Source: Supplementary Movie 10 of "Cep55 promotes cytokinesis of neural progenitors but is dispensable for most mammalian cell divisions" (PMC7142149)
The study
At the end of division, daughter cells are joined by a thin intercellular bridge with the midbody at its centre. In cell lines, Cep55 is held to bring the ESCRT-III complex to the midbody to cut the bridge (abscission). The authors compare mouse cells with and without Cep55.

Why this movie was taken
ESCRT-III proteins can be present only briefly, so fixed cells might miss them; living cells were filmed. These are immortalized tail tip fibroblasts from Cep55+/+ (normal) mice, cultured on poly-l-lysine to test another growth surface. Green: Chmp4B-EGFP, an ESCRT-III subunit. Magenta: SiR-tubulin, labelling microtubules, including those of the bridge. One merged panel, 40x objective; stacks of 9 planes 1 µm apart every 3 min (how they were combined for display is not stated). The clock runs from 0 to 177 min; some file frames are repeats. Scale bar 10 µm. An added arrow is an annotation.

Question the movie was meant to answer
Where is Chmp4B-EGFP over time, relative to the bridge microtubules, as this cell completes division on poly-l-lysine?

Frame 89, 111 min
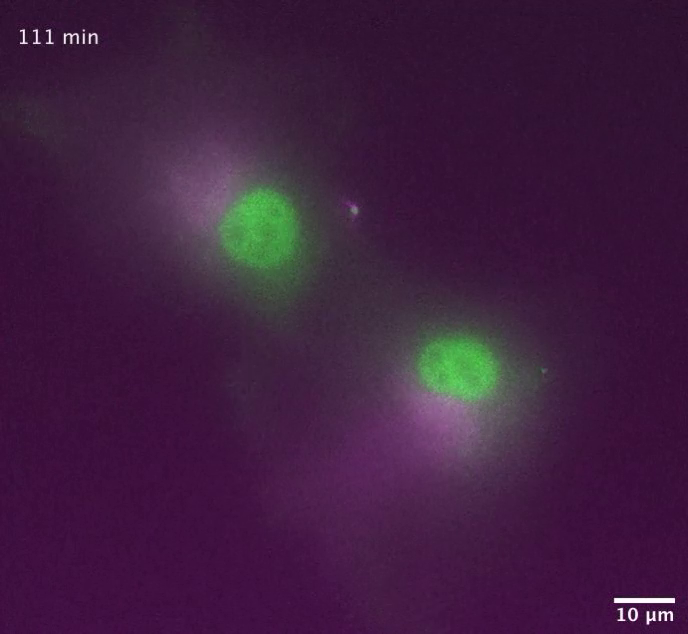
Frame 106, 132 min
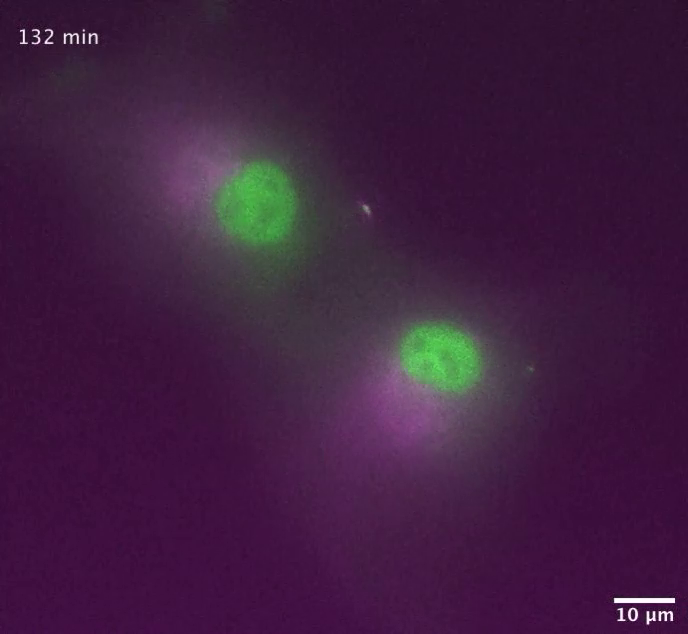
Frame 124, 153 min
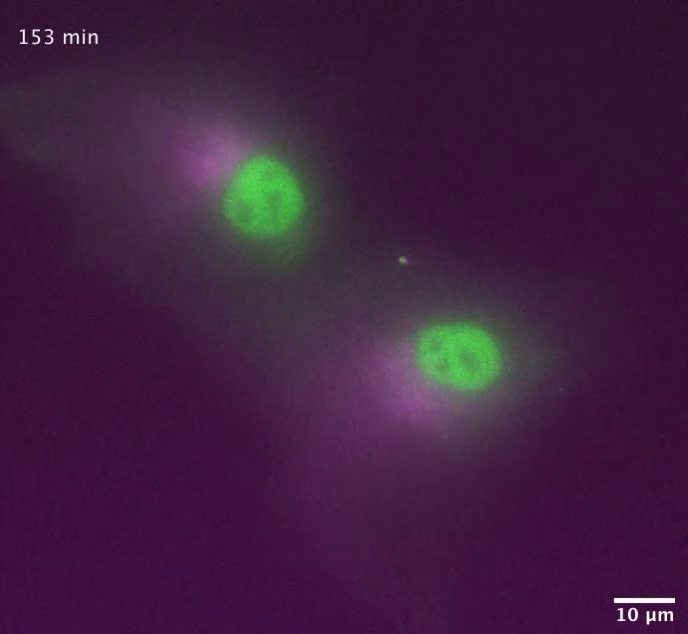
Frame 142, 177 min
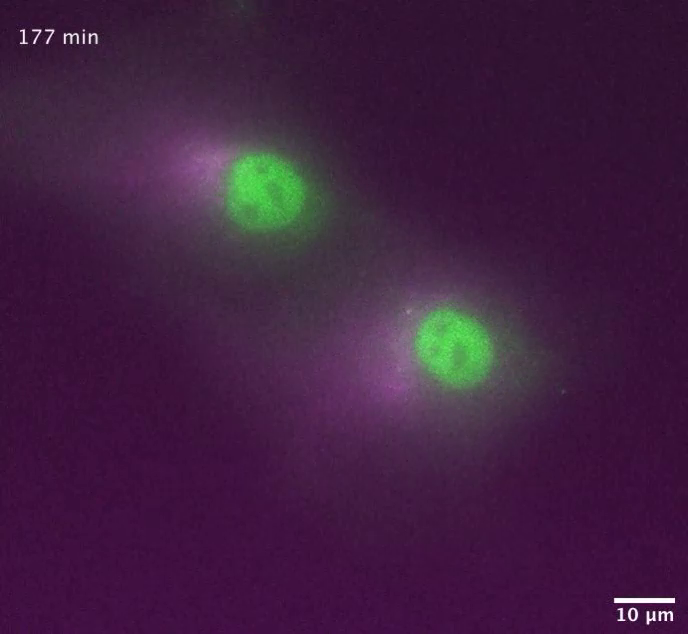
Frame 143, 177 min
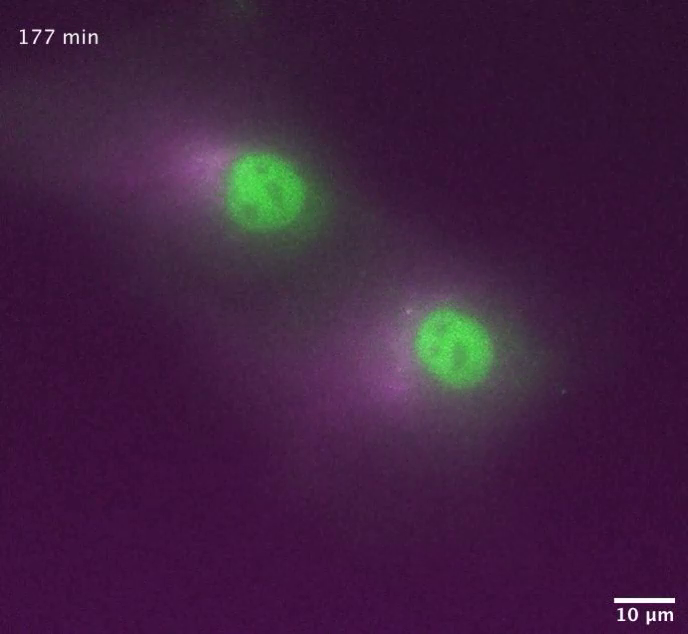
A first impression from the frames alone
The remnant ends with the daughter whose microtubule arm was lost first, after reversing direction. Seen: the partner-side tubulin arm goes first (96-102 min) and the remnant shifts toward the elongated daughter, whose arm persists to about 123-126 min. After 132 min the remnant travels the other way and stops about 3 µm from the partner's nucleus. Known: if the first cut is complete, the remnant should stay attached to the side cut last. Inference: microtubule loss on the partner side may not have meant membrane scission, so a microtubule-free tether survived and reeled the remnant back. Alternatively both sides were cut and the partner captured a free or surface-bound remnant. Either way, the order of microtubule loss did not predict inheritance in this cell.

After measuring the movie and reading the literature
Midbody leftover reverses course to the other daughter
In one dividing mouse fibroblast, the leftover of the bridge first sat near the daughter whose microtubule arm stayed brighter, then reversed and ended beside the other daughter; whether the side that faded first had really been cut could not be tested.

What cannot be tested comes first: with no membrane marker, these files cannot show which side of the bridge was cut, or when. Nothing below goes beyond one division, with partial support from a second; of 4 movies, 1 shows the pattern, 1 shows it in part, and 2 cannot test it.

When a cell divides, the bridge is cut on one side of the midbody and the leftover stays with the other daughter, or it is cut on both and set free (abstract). The first reader saw a leftover that ended with the daughter whose microtubule arm went first.

The travel is real. The remnant comes within 8.5 µm of the elongated daughter's nucleus at 108 min, then reverses after 126 min. By 147 min it is 20.6 µm away and 10.3 µm from the partner, and from 168 min a faint spot lies beside the partner's nucleus. Nuclei move much less.

The order of loss is half right. The partner-side arm dims first, from 53 at 93 min to 15 at 102, while the other side still reads 31-50. But it bends and stays mostly above noise; only at 114-117 min can it not be told from loss. The elongated-side arm then falls from 33 at 123 min to 5 at 138.

My reading is that early dimming was not a cut, and that release came later on the elongated side. In favour, Chmp4B at its brightest (144-147 min) is displaced toward that side, and tubulin lies partner-side at 138 and 147 min. Against, Chmp4B is displaced toward the partner at 99-123 min, as an early cut there would predict, and tubulin is on the elongated side again at 150 min. No tether is seen. A cut on both sides followed by capture is therefore a close rival.

Movie 7, a normal cell without poly-l-lysine, fits in part. Its partner-side arm is faint at 111-126 min and recovers; the near-side arm is gone at 153-156 min, and 3 min later the remnant is about 70 µm away, near the partner. The rod's orientation then changes, which I cannot explain. Movies 8 and 9 look even by eye and show no reversal.

The source text read, Fig. 6 and word searches of the supplements do not follow remnant fate. HeLa work already separates the microtubule cut from the membrane cut. What is left is small: the first arm to fade need not be the losing side.

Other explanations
1. Both sides cut (partner side about 99-120 min, other side later), then the partner captures a free or surface-bound remnant. For: early Chmp4B offset toward the partner, 114-117 min signal near spill-over, slow stepwise travel, no arms after 153-156 min, no visible tether; bilateral cutting and later tethering are established. Against: partner-side red persists above noise through 138-147. About 0.33. Not separable from the best reading without a membrane marker.
2. The remnant rides on one daughter's overlapping lamella, or only its projected position changes, so its place is not ownership. For: wide-field stack, spread cells, unresolved edges. Against: nuclei move little. About 0.12.
3. Spot identity switch at 165-168 min: would affect only the final position; the reversal at 126-147 min precedes it. About 0.05.
4. Tilt out of focus: the arm bends, so some of the dimming may be focus. Bleaching would dim both sides.

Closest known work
Nearest opened: PMC10908825 (passages). HeLa: microtubule cut and membrane cut are separate, microtubules first, no correlation in timing; scission is often successive on both sides and the remnant can be tethered. Same: microtubule loss is not scission. Differs: HeLa; passages found do not link the first side to remnant ownership. Left as possibly new: only the side-to-owner link, from one cell and a partial second.
PMC5823655 (opened, one passage): tension-driven abscission in human fibroblasts; the passage says nothing on remnant fate.
PMC6174351 (abstract only): one-sided cut gives the midbody to the opposite daughter, two-sided cut expels it.
PMC7994562, PMC6639393 (abstracts only): remnants inherited, or secreted and engulfed.
PMC7142149 (source, opened): no remnant fate in what was read.

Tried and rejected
Stage drift (nuclei move much less than the remnant). Repeated frames (reduced to 60 distinct time points). The first tracker had a wrong crop and was caught by the added arrow at 81 min; redone. The first Movie 7 red-peak search missed the visible rod, so it was not counted; replaced by combined-channel peaks and axis profiles. A magenta spot at 144 min in Movie 7 appears once and is taken as debris. A tether in the main movie was looked for and not seen; no positive control was run on that movie, so this does not exclude one.

